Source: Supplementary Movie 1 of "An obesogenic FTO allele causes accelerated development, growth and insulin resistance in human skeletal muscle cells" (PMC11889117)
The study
The authors use CRISPR prime editing to put the obesity-associated A allele of the FTO SNP rs9939609 into human embryonic stem cell lines (H1, H7, H9) that are originally TT. They differentiate edited and unedited cells in parallel into several tissues, including skeletal muscle, and compare them.

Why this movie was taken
It shows the unedited control, FTO rs9939609-TT myotubes (multinucleated muscle cells) grown in a flat 2D culture; a companion movie shows A-allele myotubes. Which of the three stem cell lines is filmed is not stated. Cultures of this kind were filmed after 14 days of directed differentiation on a Nikon microscope. It is a single panel that looks like transmitted light; no fluorescent marker is described, and the yellow and blue tints are not described as labels. No electrical stimulation is mentioned for the 2D cultures. The legend gives the time as 20 s. No clock or scale bar is visible in the first and last frames.

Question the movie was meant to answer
Do TT myotubes in 2D culture move or not, and if so, where and over how much of the field?

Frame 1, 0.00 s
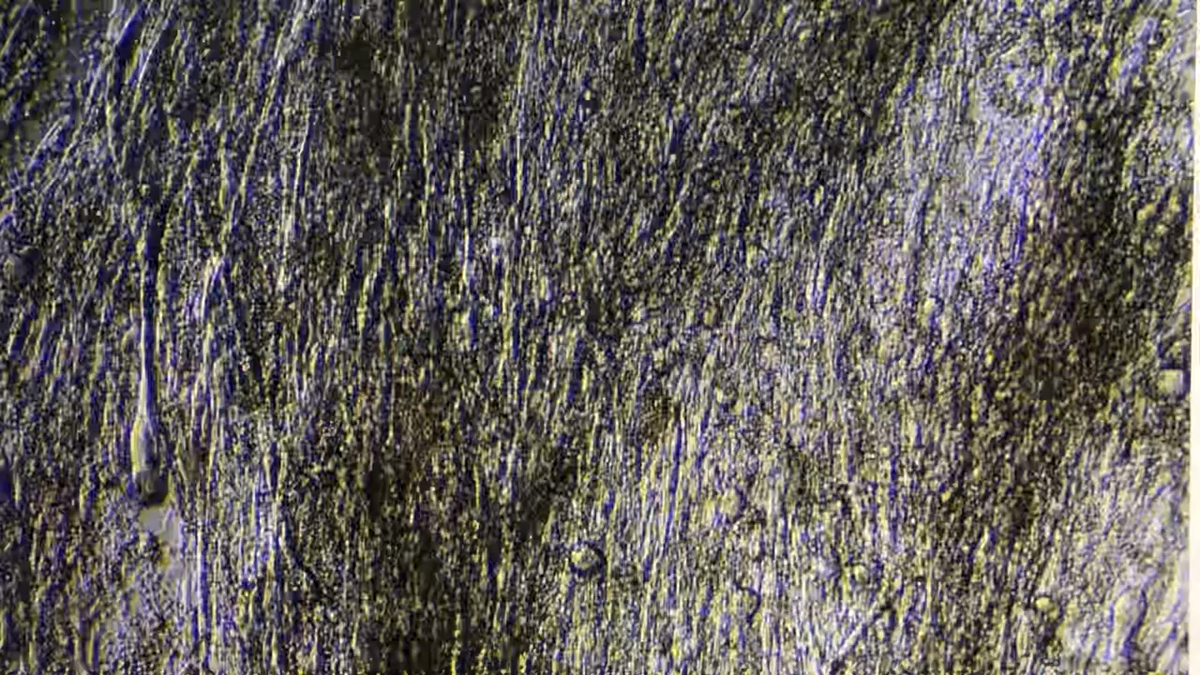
These are human muscle fibres in the making. Stem-cell-derived myoblasts have left the cell cycle, lined up and fused into long multinucleated myotubes, which in other cultures go on to assemble actin and myosin into sarcomeres. When such a myotube depolarises, its sarcoplasmic reticulum releases calcium, myosin pulls on actin and the cell shortens along its length; calcium is then pumped back and the cell relaxes. Cultured myotubes can do this without nerve or electrode once their membrane excitability, calcium release and sarcomeres are mature enough and coupled. The film asks whether unedited TT myotubes, the baseline for the A-allele cells, twitch on their own.

At the start the cells have formed a crowded, nearly confluent sheet, with elongated cells running mostly parallel along one shared axis, so any synchronous shortening should pull the sheet along that axis. Near one edge, a thick, isolated myotube tapers and ends in a swollen tip beside a small cell-free gap, perhaps where it has lost or weakened its anchorage. Scattered rounded cells are probably unfused or dying, and darker patches may be multilayered. Striations and nuclei cannot be resolved, so sarcomere maturity is unknown, and a single frame cannot tell resting from contracting muscle.

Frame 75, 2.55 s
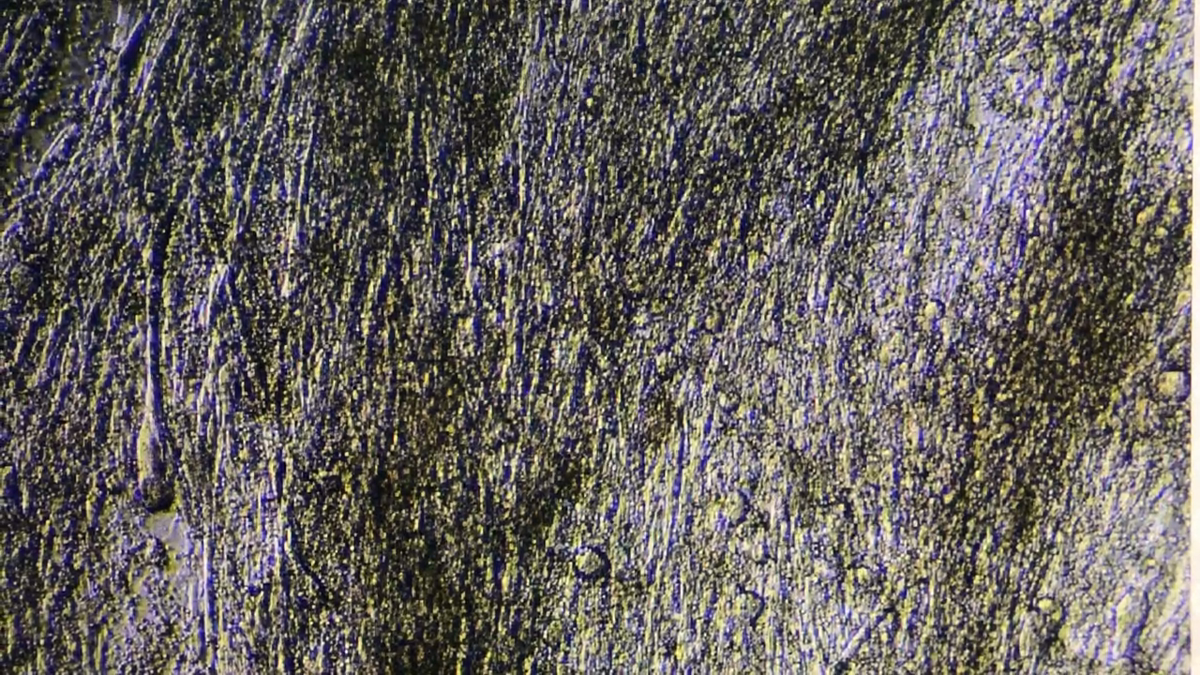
A few TT myotubes are already contracting on their own, while most of the sheet stays passive. One strand, a long myotube or small bundle, lies along the dark band beside the paler patch, far from the thick myotube. It twitches at about 0.4 and 1.8 s, moving within roughly 0.4 s and relaxing over most of the next second. Its two ends draw toward each other by roughly 1% of the length between them, while cells a little to either side keep their places. Such convergence is shortening by cross-bridges; the fast rise and slower fall fit calcium release followed by slower reuptake, though calcium is not imaged. Other stem-cell-derived myotubes also contract spontaneously, with spontaneous calcium transients (PMC5760720).

A second myotube, near the middle of the sheet, contracts once and more slowly. Part of it is pulled along its length from about 0.5 s, a stretch farther along follows roughly half a second later, and it has almost relaxed by 2.5 s. A slowly spreading activation is possible but a guess.

The thick myotube does not shorten. It and its neighbours shift together, and displacement shrinks smoothly across the sheet, as a slight rotation of the view produces. The twitches are small, at most about 0.4% of the field width, so they are easily lost in this drift.

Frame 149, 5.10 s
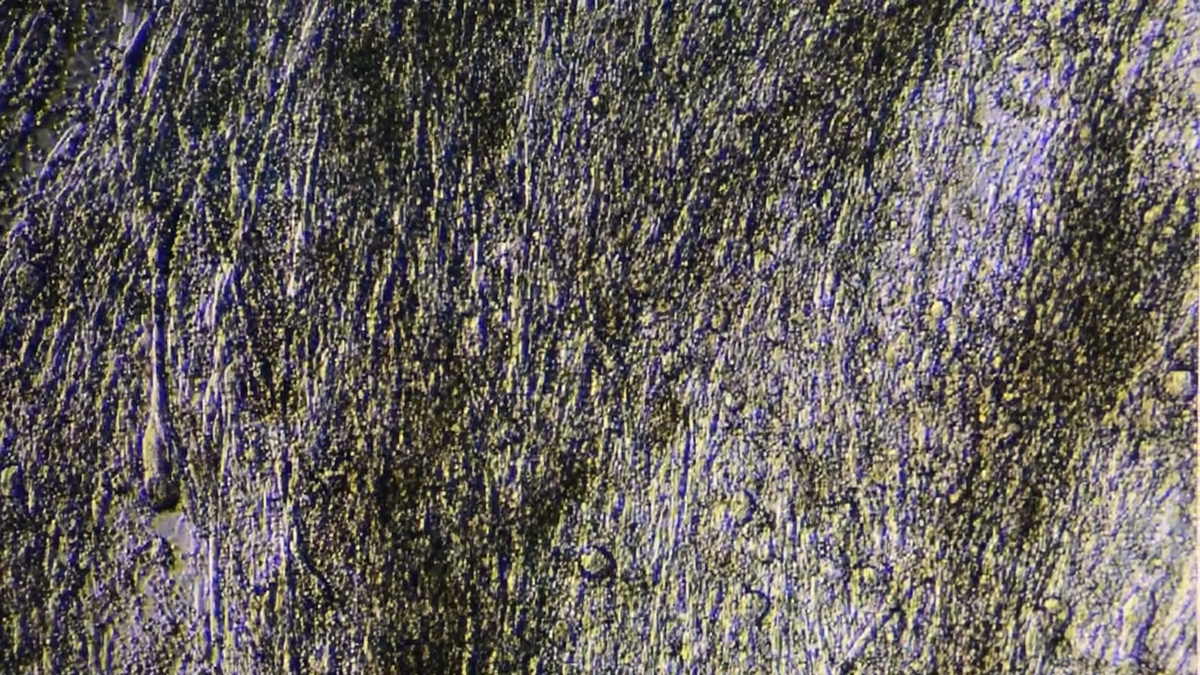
The strand beside the paler patch keeps beating, with further twitches starting at about 3.1 and 4.45 s. Intervals of about 1.3 s, close to the earlier ones, point to an intrinsic pacemaker: probably a membrane that repeatedly drifts to threshold, since no stimulation is mentioned. Human stem-cell-derived myotubes elsewhere fire repetitive action potentials spontaneously (PMC4672046). Each beat is again a quick pull and a slower relaxation, confined to the strand and the cells closest to it. The mid-sheet myotube finishes relaxing by about 3 s and does not fire again, so the two are not driven together.

Most myotubes stay mechanically quiet. The thick one keeps its length and taper, and its swollen tip stays beside the cell-free gap; if its anchorage is weak, as I guessed, even a modest contraction should pull it away.

Between about 2.7 and 3.1 s every cell jerks sideways by about half a percent of the field width and partly back. That lasts about as long as a twitch, but all cells keep their spacing and the border of the recorded view shifts with them, so it is movement of the recording. Myotubes that neither shorten nor tug may be electrically silent, poorly coupled or held isometric; the film cannot tell which.

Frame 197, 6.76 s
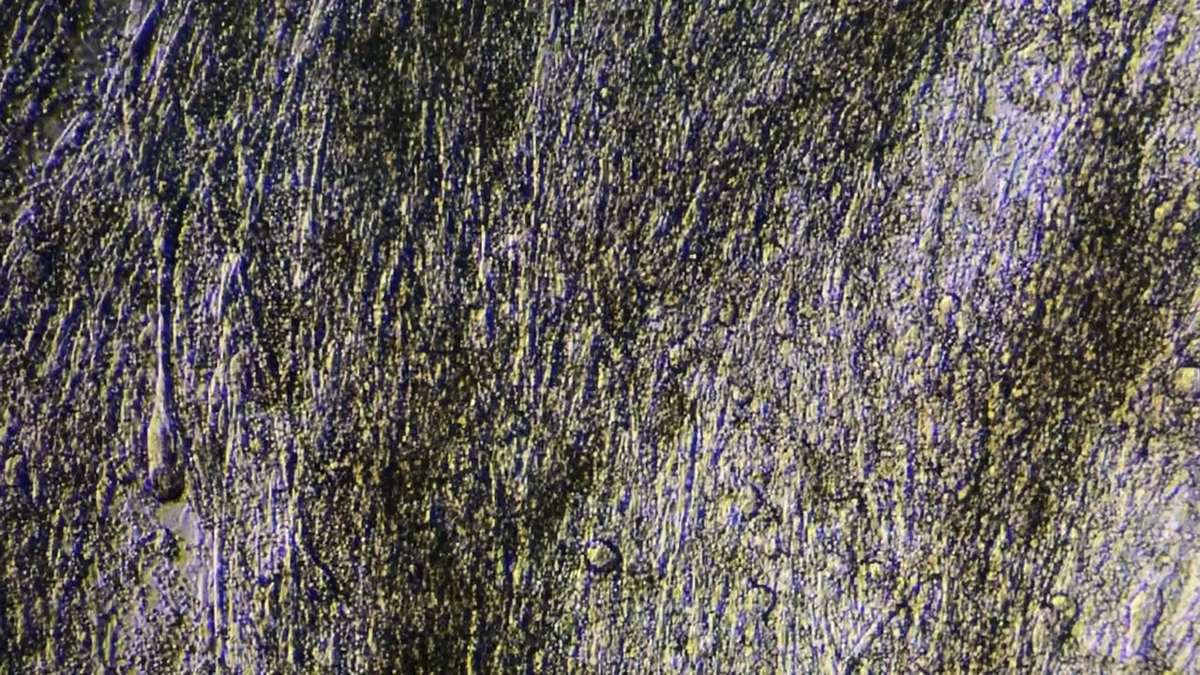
The strand beside the paler patch twitches again, starting at about 5.75 s, and is relaxing as this interval ends. Five beats have now come at nearly even spacing, about 0.75 per second, so its excitation, calcium release and sarcomeres must already be coupled well enough to turn firing into visible shortening. Maturity therefore cannot be the limit everywhere in this culture.

The rest of the sheet does not follow. The thick myotube keeps its length, its swollen tip has not pulled back from the gap, and rounded cells away from the strand keep their spacing. The mid-sheet myotube that contracted once has stayed relaxed since about 3 s. In rat myotube cultures, incompletely fused neighbours can be electrically coupled (PMC5095645); here the confined beat suggests that any such coupling is too weak to recruit the sheet, or that the neighbours cannot shorten against their adhesions.

The whole sheet also shifts together and turns slightly, with the recorded border, so this larger motion is drift of the view. Cells are displaced by it without changing their distances, which is how it differs from the local beat.

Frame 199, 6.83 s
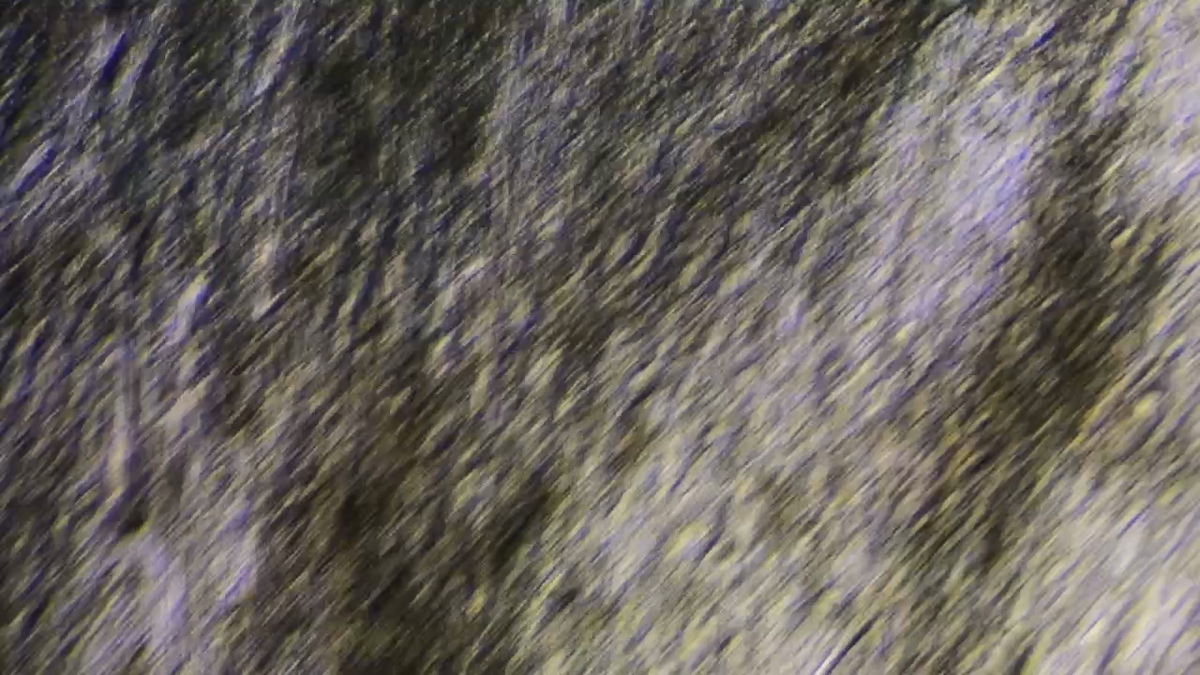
The TT myotubes do not cause this sudden motion. In under 0.1 s the whole sheet lurches together and its cells smear into parallel streaks, running obliquely across the myotube axis, although aligned fibres that shorten should pull mainly along it. The thick myotube, the gap beside its tip and the broad bright and dark regions all shift the same way by roughly similar amounts. The beating strand gives a direct comparison: its twitches draw its own ends together over a few tenths of a second and leave the rest of the sheet in place. It was relaxing from its last beat when the lurch began, so the jolt does not coincide with the start of a twitch either.

A sudden movement of the dish, stage or camera fits best. A strong pull from muscle outside the view is less likely, because tension passing through an adherent sheet should fade with distance. The blur hides the strand for now, so whether its rhythm continues cannot be seen at this moment.

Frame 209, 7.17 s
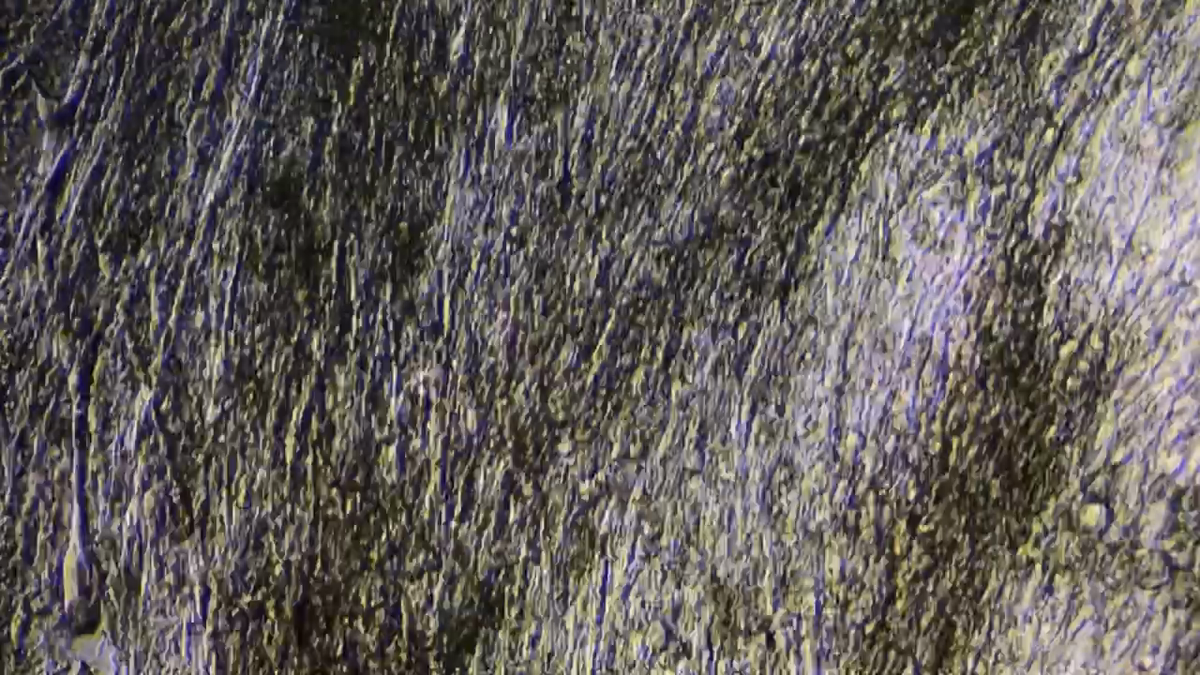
The TT sheet is carried by a second outside movement, and the beat of the active strand cannot be followed through it. After the first lurch the sheet came nearly to rest from about 6.90 to 7.07 s, with no gradual return as a relaxing muscle would produce. A second lurch then smeared all the cells, and by 7.17 s the thick myotube near one edge and a bright rounded cell near the opposite edge had moved almost the same distance in the same direction. The myotube kept its length, and its swollen tip still lies beside the gap.

This second shift runs close to the myotube axis, so direction no longer argues against muscle, as I had used it to do. Uniformity still does: the strand's earlier twitches changed the distances between cells along it, whereas here cells move as a rigid unit. Handling of the dish, stage or camera remains the likeliest cause. At its earlier spacing the strand should fire about now, but blur and displacement would hide so small a pull.

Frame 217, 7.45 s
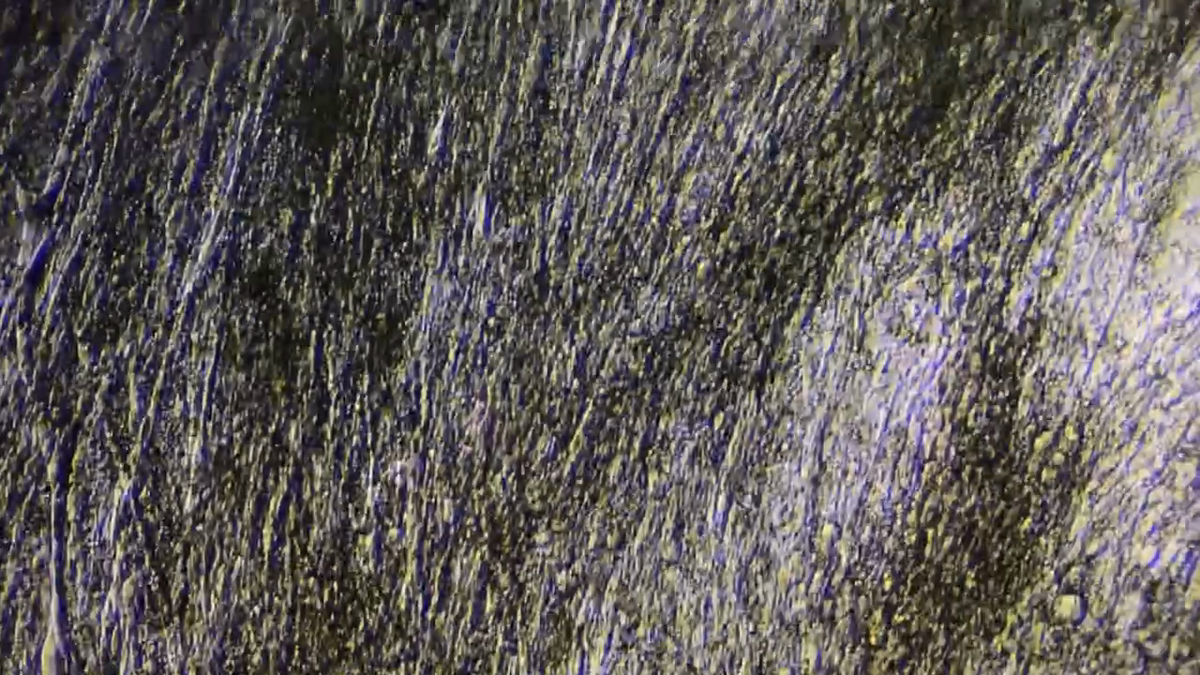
The TT myotubes are carried along by another outside movement, which again covers any beat of the active strand. The whole sheet creeps slowly along the myotube axis until about 7.31 s, jumps by 7.34 s, then moves further in the same direction by 7.45 s. The thick myotube, the bright rounded cell near the opposite edge and the cells between them travel nearly the same distance. At 7.31 s only one end of the field smears, which could pass for a local twitch, but all the cells have shifted together by the next moment, so the camera probably recorded that part of the field slightly later.

These lurches are unlike the contraction rhythm seen before them. The strand shortens and springs back at about 0.75 beats per second as calcium is, presumably, pumped away, whereas these steps come several times a second and add up without any return. The thick myotube's swollen tip has now been carried out of view, so it no longer tests for retraction.

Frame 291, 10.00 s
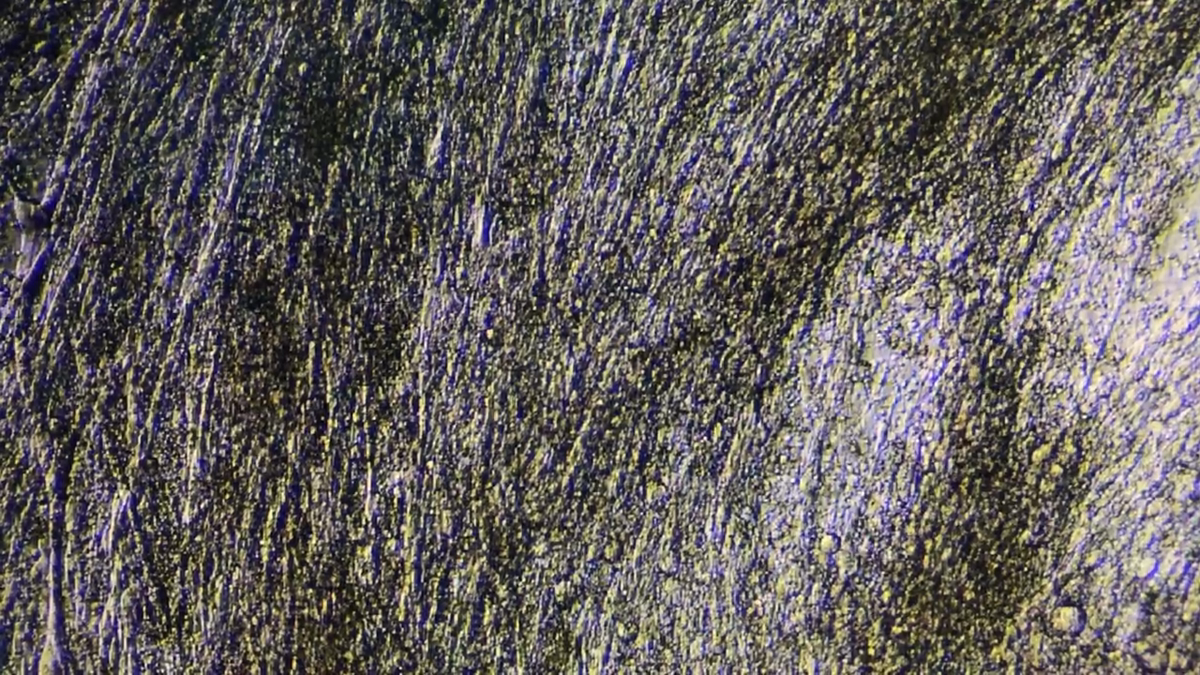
Local beating is visible again once the lurches stop. A last shift along the fibres, shared by cells at opposite edges, ends by about 7.86 s; the strand in the dark band beside the paler patch then twitches at about 8.2 and 9.3 s. Its pacemaker has therefore come through the handling, and the new interval, about 1.2 s, is shorter than the earlier 1.3 s. Its stretches move together to within about 0.1 s over roughly a third of the field width, which fits a conducted action potential in one long myotube or tightly coupled bundle better than slow mechanical relay.

The shifted view adds two weaker sites. A fibre on the fibre-rich side, near the dark branched cell, twitches from about 8.3 s and starts again near 10 s, and tissue at the end of a narrow straight myotube beside the brightest area is pulled from about 9.6 s. Neither keeps the strand's time, so each probably has its own pacemaker.

Many small rounded bodies stand out among the fibres, probably unfused or dying cells and debris. Those over the strand ride with it, while those over most of the sheet keep their spacing. Most myotubes therefore still do not visibly shorten.

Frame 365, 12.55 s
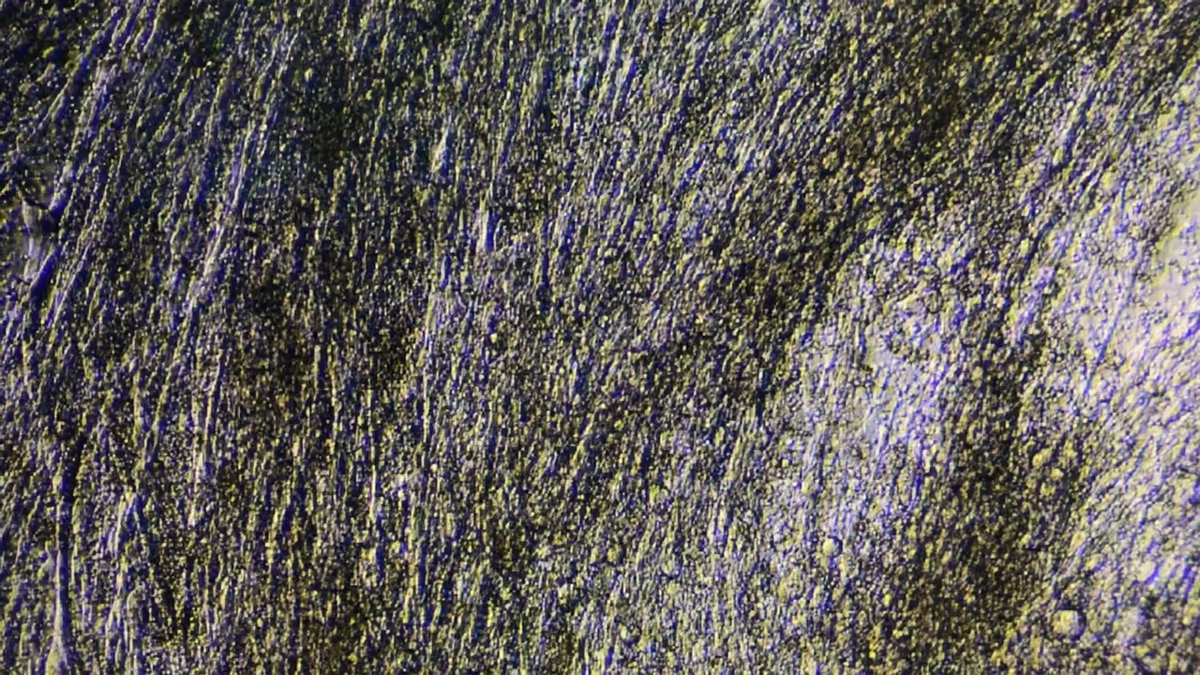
The strand beside the paler patch keeps twitching, at about 10.5 and 11.6 s, with slightly shorter intervals (about 1.1 s). Its middle swings or slides by up to about 0.2% of the field width and recovers each time, so calcium release and reuptake are probably cycling once per beat without visible failure. The fibre on the fibre-rich side fires too, near 10.0 and 11.7 s, at its own slower pace of about 1.65 s.

The narrow straight myotube beside the brightest area finishes relaxing from its earlier pull and does not fire again here. Its activity is thus irregular, unlike the strand's, although the two lie close together. Separate timing at such short range argues that these myotubes are not firing as one electrically joined sheet, as heart muscle cells would.

Near the opposite edge the cells creep slowly inward, and the movement fades toward the middle. The field shrinks equally along and across the fibres, whereas shortening would act along them, so a small change of magnification, probably from focus, explains it. The remaining cells keep their spacing.

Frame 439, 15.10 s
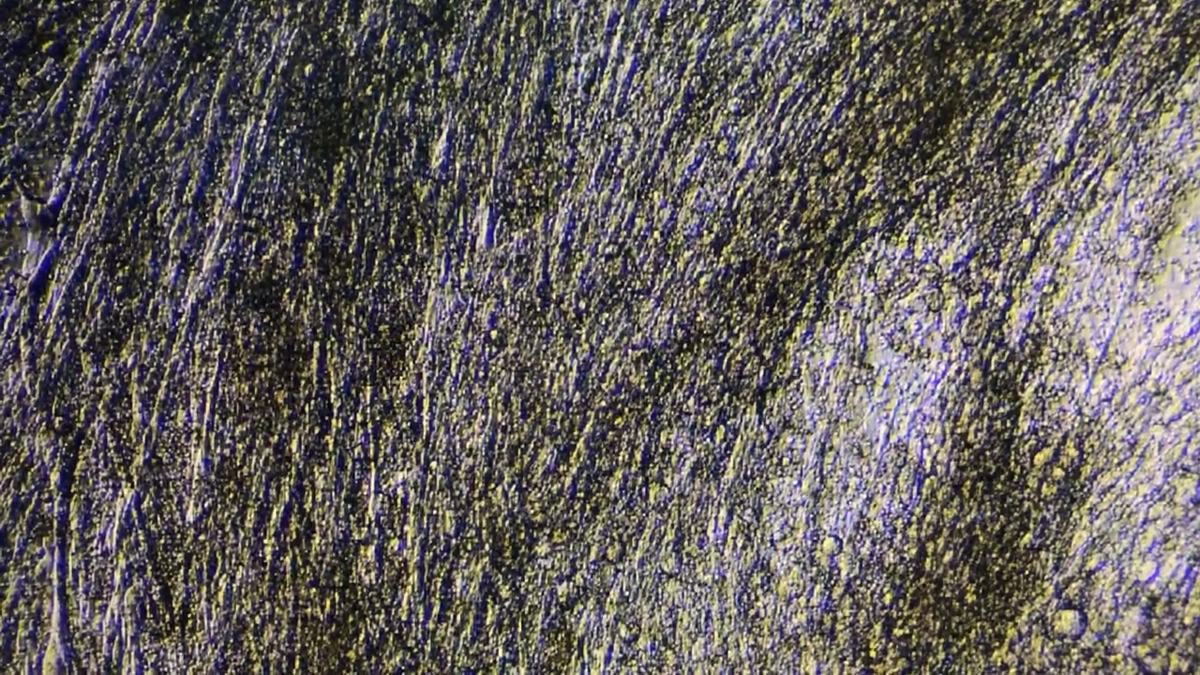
Three separate contractile units are active at once in the TT sheet. The main strand twitches at about 12.7, 13.7 and 14.7 s, now close to once a second. The fibre on the fibre-rich side twitches near 13.4 and 15.0 s, and the end of the narrow straight myotube is pulled once, from about 13.1 s, and relaxes over nearly a second. Their periods and starts differ, so each probably reaches threshold alone; a dish movement would shift all three together.

The strand is quickening. A slow depolarisation, slight warming under the lamp or a lasting effect of the lurches could each raise its firing rate, but nothing here separates them.

The long fibres near the edge that crept earlier keep their length and angle, as does a dark, branched cell beside a small pale gap. That free border should give way first if a fibre beneath it pulled, and it shows no retraction. Most rounded cells also keep their spacing, so the twitching units remain few. Adhesion may hold other fibres isometric, or they may not be firing at all.

